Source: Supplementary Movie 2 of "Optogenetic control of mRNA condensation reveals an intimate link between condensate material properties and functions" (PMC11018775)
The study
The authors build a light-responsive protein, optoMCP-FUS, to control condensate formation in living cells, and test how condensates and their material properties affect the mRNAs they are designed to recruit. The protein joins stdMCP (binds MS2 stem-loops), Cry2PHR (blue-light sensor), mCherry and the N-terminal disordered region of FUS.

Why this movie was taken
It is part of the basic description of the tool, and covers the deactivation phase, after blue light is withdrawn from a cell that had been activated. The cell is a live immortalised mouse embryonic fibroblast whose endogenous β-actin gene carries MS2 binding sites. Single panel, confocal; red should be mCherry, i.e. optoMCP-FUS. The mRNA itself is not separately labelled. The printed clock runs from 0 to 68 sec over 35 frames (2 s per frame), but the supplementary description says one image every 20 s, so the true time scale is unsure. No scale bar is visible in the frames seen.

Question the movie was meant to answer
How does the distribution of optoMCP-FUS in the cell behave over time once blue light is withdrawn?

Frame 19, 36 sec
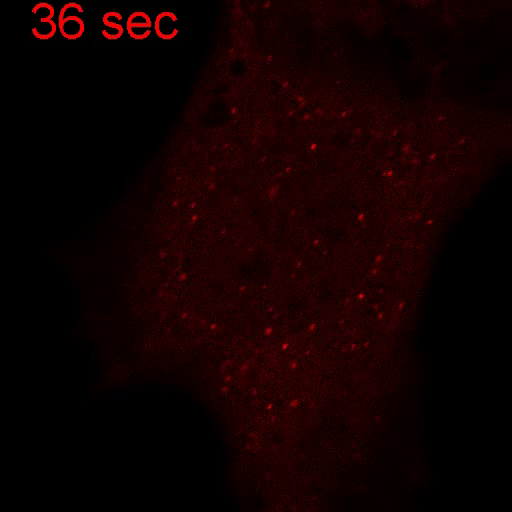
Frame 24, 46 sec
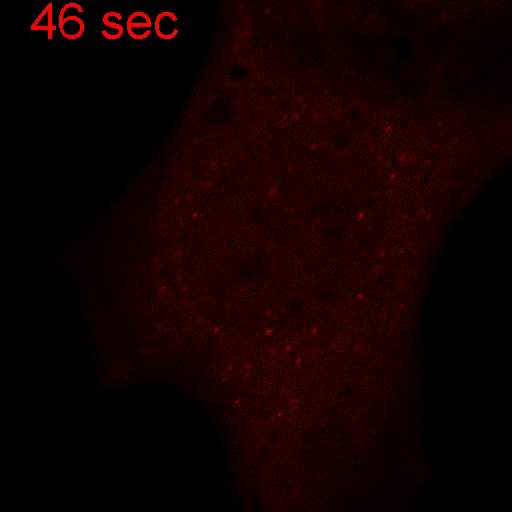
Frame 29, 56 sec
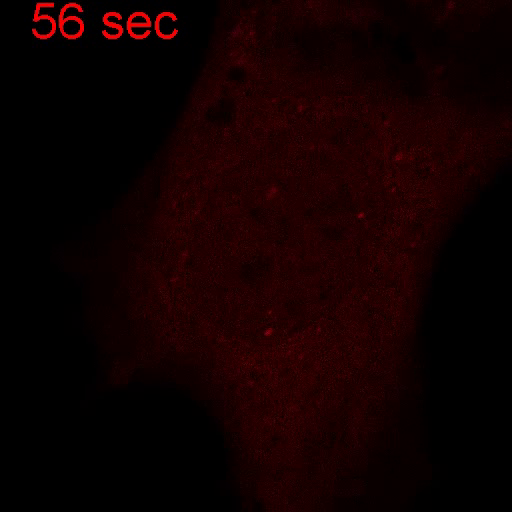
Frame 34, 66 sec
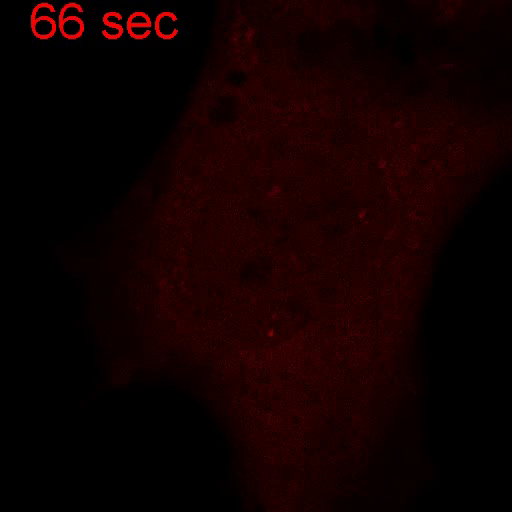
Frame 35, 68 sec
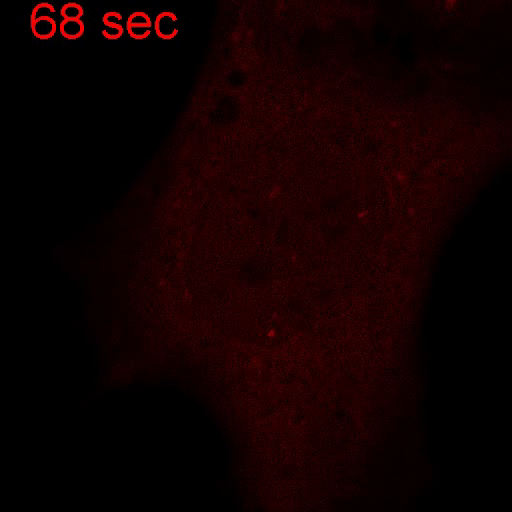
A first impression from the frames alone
A fixed set of nuclear foci outlasts light-induced condensates and may be transcription sites that recruit extra optoMCP-FUS in light. Seen: as other spots vanish, these few keep their positions to the last frame and dim only modestly, while other nearly immobile spots at the lower and lower-right nuclear edge fade. Earlier notes found the same set before blue light in the companion movie, brightening during activation and dimming back. Inference: stdMCP on nascent β-actin RNA seeds reversible extra recruitment, so light may add protein at an active gene without being needed for the focus. This matters because the tool could perturb transcription or RNA release as well as cytoplasmic mRNA. Residual condensate or another nuclear body remains possible.

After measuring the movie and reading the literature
Four nuclear dots before, during and after light
In the one mouse cell filmed through a light cycle, four protein dots in the nucleus are visible in the first frame, brighten in blue light and are still there about 11 minutes after light is withdrawn; they may be active β-actin genes, but no test of what they are was possible.

What these spots are could not be tested: no RNA or intron label, no untagged cell followed through light, no transcription block. Everything below rests on one cell, seen in two files.

The cell makes a coat protein that binds tagged β-actin RNA and clumps in blue light. When light is withdrawn the clumps dissolve. Four nuclear spots stay: a broad patch above centre, a spot on the right, a bright one just inside the lower edge and a faint companion. All four are already visible in the first frame of the activation movie of the same cell, so this light episode did not create them. With one six-standard-deviation cut, the start and the end each show just these four. Other windows or outlines add weaker spots, so 'exactly four' is not a firm number. They shift 8-13 pixels while nuclear spots overall fall from 117 to 6.

They also respond to light. Signal rises 1.8-fold at the lower spot, 2.7 at the patch, 3.5 at the companion and 4.9 at the right one, then falls to 0.6-1.7 times the starting value. The loss from peak is 42-82 per cent, so the first reader's 'only modestly' is wrong for three of four. The rise begins within about three frames, while most other nuclear spots appear around frames 10-13; a minority of other positions rise early too. At the right spot and companion, neighbours inflate the later gain. The patch could be followed only by local search.

Are they active genes? In immortalised fibroblasts of this knock-in, up to four bright nascent β-actin loci are known, because the cells are tetraploid. Near-immobility and compact shape fit for three. Against this, the patch is broader, similar spots occur in the cytoplasm, another cell's nucleus shows 22-26 spots, and Fig. 1H shows no evident nuclear foci before light in either tagged or untagged cells at its low resolution. I put transcription sites at about even odds.

The paper does not report the foci. Fig. 1B and 1C show this cell as diffuse and total puncta near zero. A referee asked about active β-actin genes, and the authors replied that loci are hard to identify once mRNAs cluster. Fig. 1B also shows that frames are 20 s apart, so the printed clock is wrong.

Coat protein on β-actin genes is known, as are condensing coat proteins on tagged RNA. What would be new is reversible light-loading at such a site. Intron FISH after a light cycle, with untagged cells alongside, would decide it.

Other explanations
1. Residual condensate from this light episode: against, all four visible at Movie 1 frame 1. Earlier stray light is not excluded. About 0.08.
2. Nuclear body or other RNA-independent structure: for, the broad patch; against, three compact spots. About 0.25 for the set, higher for the patch.
3. Non-specific aggregates of the fusion: for, similar bright spots in cytoplasm at upper right in the dark state; against, nuclear ones barely move. About 0.17.
4. Light gain is ordinary condensate formation on or beside the spots: for, neighbours lie inside the measuring circle of right and companion at peak, and patch and companion are ordinary by peak brightness (49th, 81st percentile); some other nuclear positions also rise early (90th percentile 21.8 at frame 7, 31.2 at frame 10). Against, the gain begins before neighbours appear and the isolated lower spot rises 1.8-fold. About 0.35 as main cause of the gain.
5. Noise, codec, bleaching or drift: rejected.

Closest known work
Nearest: PMC4929003 (opened, passages): MEFs from the same β-actin MS2 knock-in show MCP-bright nascent-RNA loci, up to four per living nucleus, consistent with tetraploidy. Same: tag, gene, cell kind, appearance. Differs: ordinary MCP, serum induction, no light. What is left as new: the same kind of focus, if it is one, gaining and losing protein with light.
PMC13571416 (opened, passages): trimerising MCP makes phase-separated bright assemblies at MS2-tagged RNA in pig cells. Same: condensing coat protein amplifies RNA foci. Differs: no light control or reversal.
PMC12421996 (opened, passages): viral Gag condensates transiently meet MS2-labelled transcription bursts. Differs: viral protein, not optogenetic.
PMC11018775 (source, opened): no such report. Seven searches found no Cry2-MCP protein cycling on an active gene; the searches cover titles and abstracts only.

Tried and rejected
Residual condensate: rejected by Movie 1 frame 1. Codec, bleaching, drift: rejected. 'Dim only modestly': wrong for three of four (65-82 per cent fall from peak). Lower-right spot as a permanent focus: dissolves late and is not in the starting set. The four as uniquely bright condensates: not so for patch and companion. Movie 3 as a count of gene loci: failed, 22-26 spots per window. A random-pairing estimate (about 2 in a million by hand) is dropped as evidence, because cut and window were chosen after viewing.

